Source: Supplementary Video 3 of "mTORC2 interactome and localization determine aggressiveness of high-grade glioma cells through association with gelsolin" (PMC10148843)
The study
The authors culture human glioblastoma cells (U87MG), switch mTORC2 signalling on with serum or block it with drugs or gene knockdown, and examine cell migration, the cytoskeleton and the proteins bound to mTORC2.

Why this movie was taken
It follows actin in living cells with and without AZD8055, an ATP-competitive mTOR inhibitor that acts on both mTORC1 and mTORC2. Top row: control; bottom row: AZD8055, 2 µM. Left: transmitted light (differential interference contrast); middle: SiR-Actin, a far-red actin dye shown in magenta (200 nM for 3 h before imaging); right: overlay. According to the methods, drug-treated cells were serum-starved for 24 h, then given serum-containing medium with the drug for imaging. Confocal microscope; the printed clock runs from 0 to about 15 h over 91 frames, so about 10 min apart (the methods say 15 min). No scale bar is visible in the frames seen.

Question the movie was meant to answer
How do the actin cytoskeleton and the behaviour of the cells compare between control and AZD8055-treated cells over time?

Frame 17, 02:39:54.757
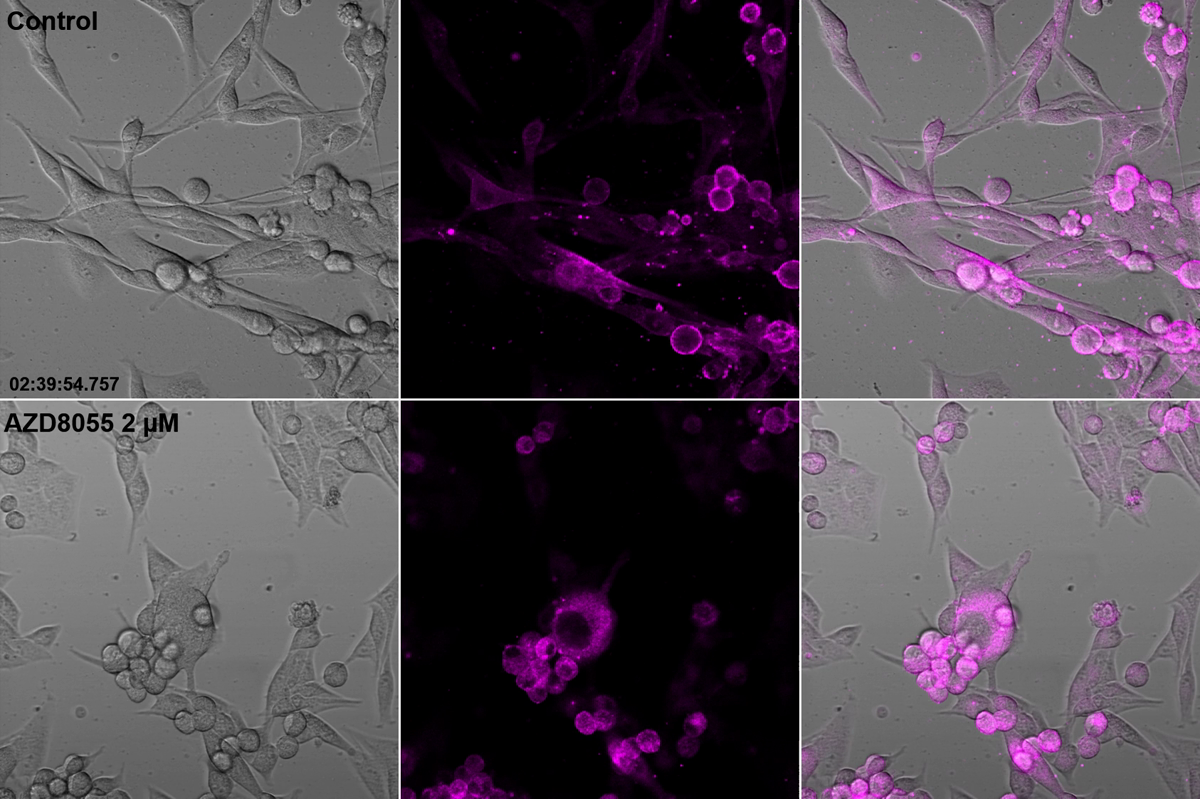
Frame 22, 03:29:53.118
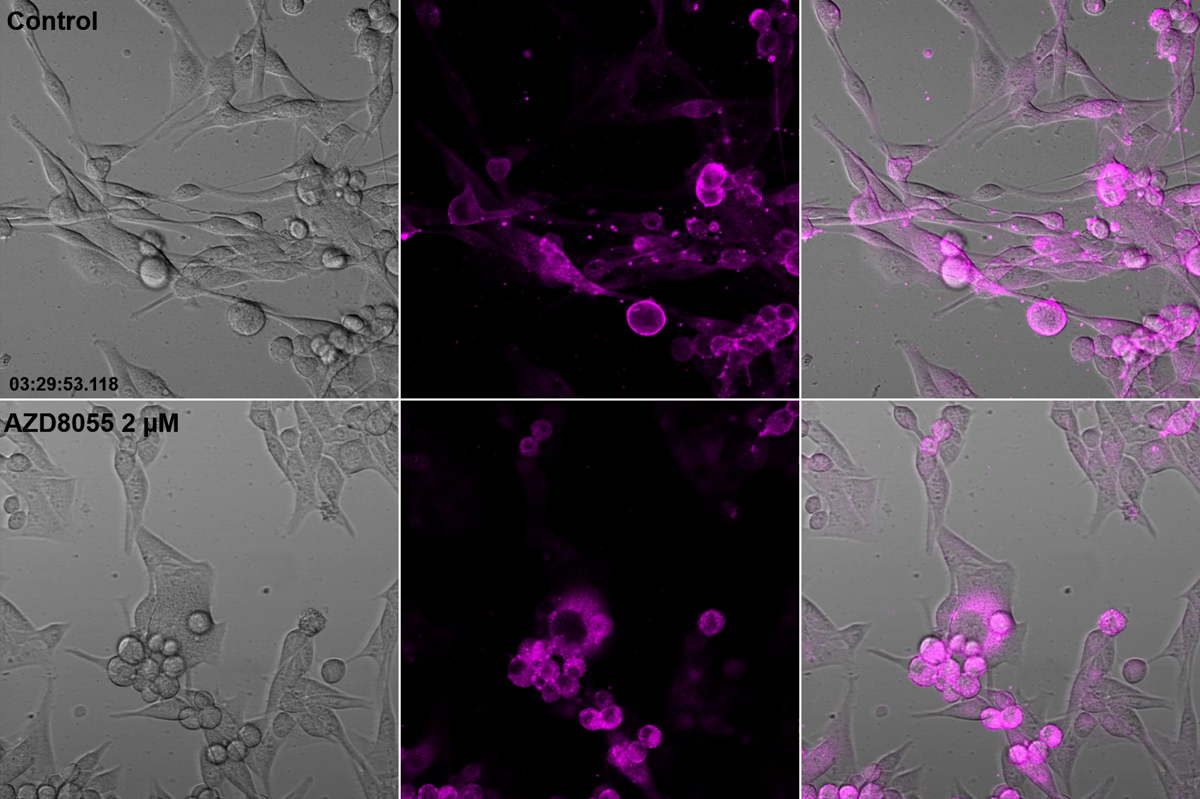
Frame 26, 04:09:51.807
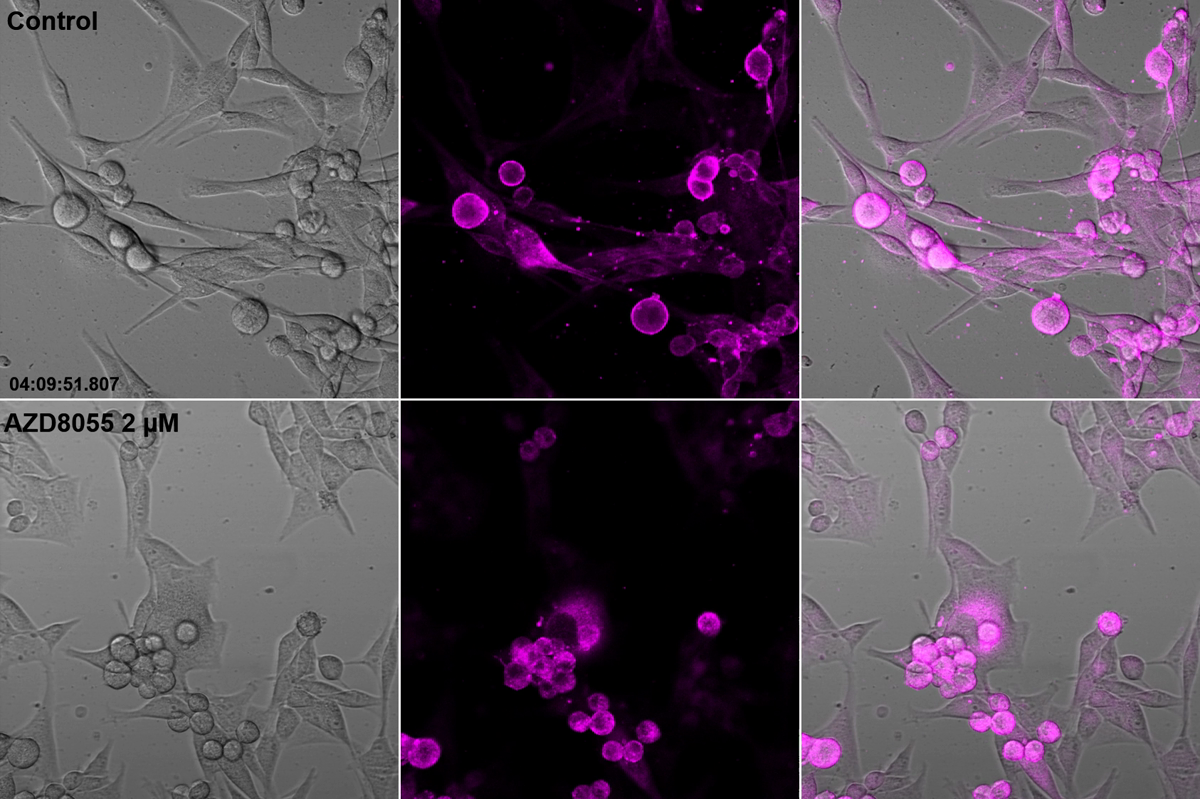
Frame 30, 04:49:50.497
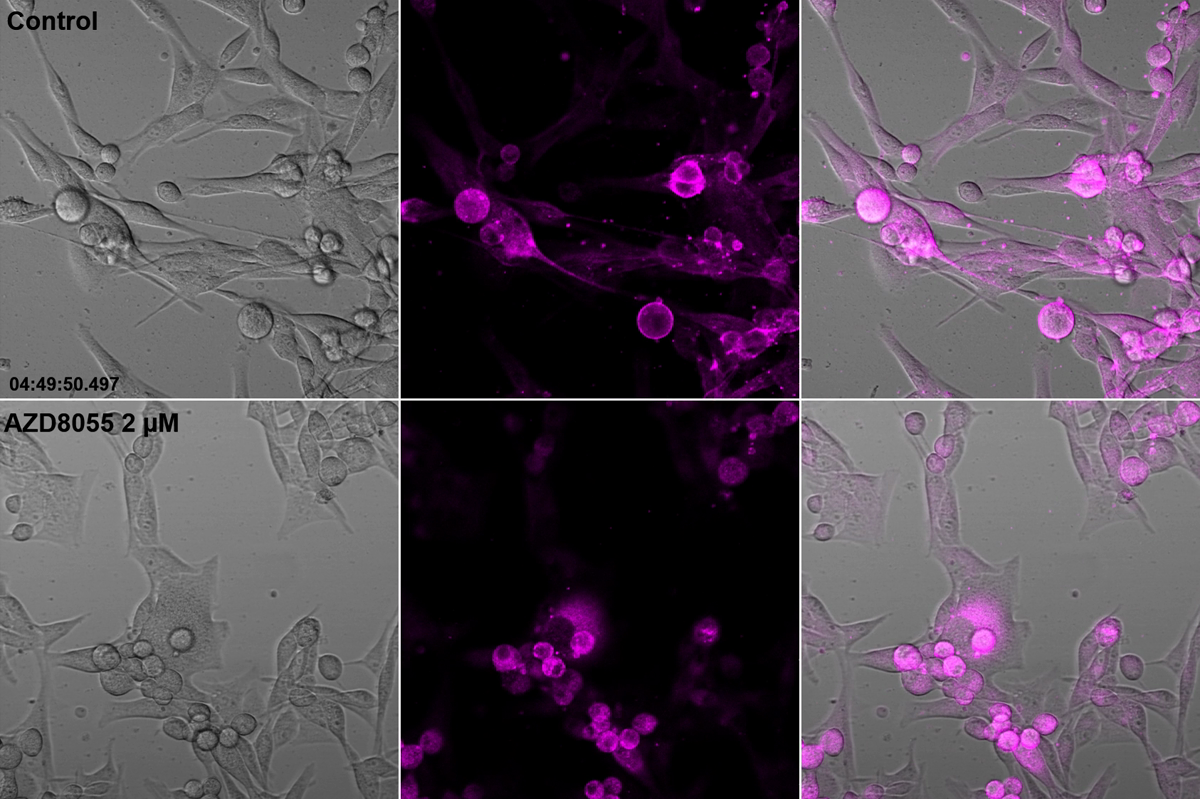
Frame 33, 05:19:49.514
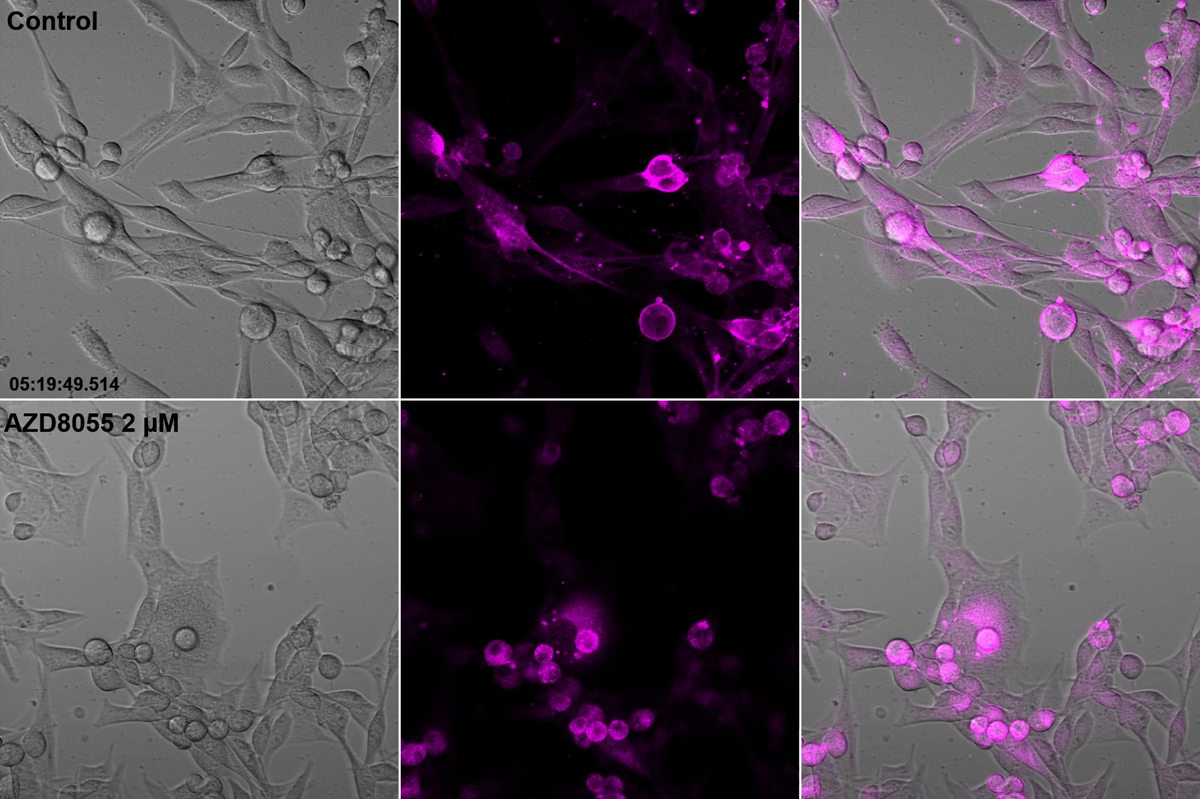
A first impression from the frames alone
A small cell sits on or in the giant cell for hours with a one-sided actin cortex: possible cell-in-cell (entosis-like) state. Seen: a small round cell at the rim of the giant cell early on comes to lie over its body as the giant cell flattens. It stays spherical, becomes the brightest SiR-Actin object nearby, and from about frame 47 to 67 its cortex is a thick crescent with a dark notch rather than an even ring. By frames 85-91 a sphere lies at the giant cell's edge. Established: in entosis the invading cell shows polarised cortical actomyosin; nutrient stress can induce the process, and mTORC1 acts at entotic vacuoles in other cells. Inference: with mTOR blocked, an internalised cell might persist undigested and even escape. A cell unable to adhere to the top of another cell would look much the same.

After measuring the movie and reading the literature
Round cell probably rides on giant cell
One round cell that starts beside a giant brain-tumour cell lies over it for about eight hours and drifts to its edge intact, most likely on top rather than inside, although a single optical slice cannot prove which.

No z-stack or membrane marker exists for this movie, so whether the small cell is on or in the giant cell can only be inferred, and from one cell.

The description is right. I followed the sphere through 91 of 91 frames. It begins outside, touching the giant cell's side. As the giant cell spreads, the sphere overlaps its rim (frames 6-18), lies clearly over the body for about eight hours (frames 20-70), and then reaches the margin and left edge, intact. The early and late spheres are the same cell.

The enclosure reading is not supported. In frames 13-17 (5 of 5 traceable; the trace failed in 8-12) the giant cell's edge crosses the sphere's image with at most 2.1 px deviation, and no neck or cup is seen. This suits two cells at different heights, though it does not say which is higher. The giant cell's nuclear zone stays round beside the sphere; in entosis the host nucleus is typically crescent-shaped. Later the giant cell's actin loses texture (0.21 to 0.06) while the sphere stays sharp. West to south of the sphere the signal is only 0.07-0.10 of its own; a synthetic 2-px shell at 0.1 or 0.2 of sphere brightness would have lifted the lowest side from 0.070 to 0.122 or 0.174. 

Some measurements point the other way. The north and north-east sides are bright (0.31-0.33), and the lowest side is slightly above that of other round cells (0.047) and controls (0.033). A shallow dent, or a thin dim shell, therefore remains possible.

The 'one-sided cortex' is a filled cell with an off-centre dark disc, perhaps the nucleus (untested). It appears at frame 46-47, about four hours after the sphere lay over the body; in entosis the actin cup forms during entry. Its asymmetry (0.054) is above the median of other round cells (0.030) but below their 90th centile (0.061). The notch occurs in 34 of 45 frames here and 41 of 117 cell-frames elsewhere. In sampled frames 34-64 the sphere is also the brightest segmented round cell; focus may contribute, but I could not separate it.

Of three other movies opened, one shows a comparable case: an untreated giant cell in Video 4 carries a round doublet for about twelve hours before it leaves. So the drug is not required for riding; whether it changes its frequency is untested. 

The source paper pictures this pair in Figure 1H without comment. The nearest paper opened, PMC5624876, shows an uncovered round cell on another cell. I give riding on top about 83%, a partial cup 9%, and true reversible enclosure 5%.

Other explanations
1. Complete but reversible cell-in-cell (entosis-like), about 5%. For: hours over the body, asymmetric actin, intact departure; exit occurred in 4 of 13 tracked MCF7 cases. Against: no entry stage, vacuole, crescent host nucleus or resolved host shell; the asymmetry appears about 4 h after the cell is over the body, whereas the entotic actin cup forms at the rear during invasion. 
2. Partial cup or crater without closure, about 9%. For: bright haze on the north/north-east side (0.31-0.33) and in frames 21-31. Against: no cup outline; west to south sides near background. 
3. Sphere beneath the giant cell, about 2%. Against: late focus lies in a plane where other spread cells are blurred. 
4. Artefact of tracking, splice or saturation, about 1%: continuous track, little saturation. The rise in relative brightness may be partly a focus effect (not separated).

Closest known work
Nearest, opened (passages): PMC5624876, entosis in attached A431 and MCF7 cells. Same: a round cell on a spread cell; scanning EM under brefeldin A shows the top round cell on a crater of the bottom cell, uncovered; 4 of 13 inner cells exit. Differs: epithelial lines, verified vacuole, crescent host nucleus. 
Opened (passages): PMC4091095, MCF10A; blebbing then an actin cup at the invader's rear during entry, half-moon host nucleus. Differs: none of these seen here; asymmetry comes hours later. 
Abstracts only: PMC7563411, PMC10907354, reviews, inner cell can survive and leave; PMC9865596, giant multinucleated U-87 cells enriched by X-rays. 
No U87MG or AZD8055 entosis paper was found (limited title/abstract search). Left as new: only one live example of a glioma cell over a giant cell, with no mechanism.

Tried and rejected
Rim-spot comparison of actin under the sphere: uninformative, because the sphere's position relative to the edge and haze gradient drifts. Giant-cell ROI in a check was misplaced; its haze and DIC-giant values were discarded and redone in a check. Automatic edge trace failed in frames 8-12. Segmentation missed the sphere before frame 40, so polarity is reported only for frames 47-67. Several notch hits in other cells are weak or large; clear ones include frames 60, 74, 75, 78, 82, 89. My first draft gave about 10 h over the body and an undeflected edge in frames 8-18; both were narrowed after a check. No micrometre scale is given, because the Figure 1H bar was not reconciled with the movie.

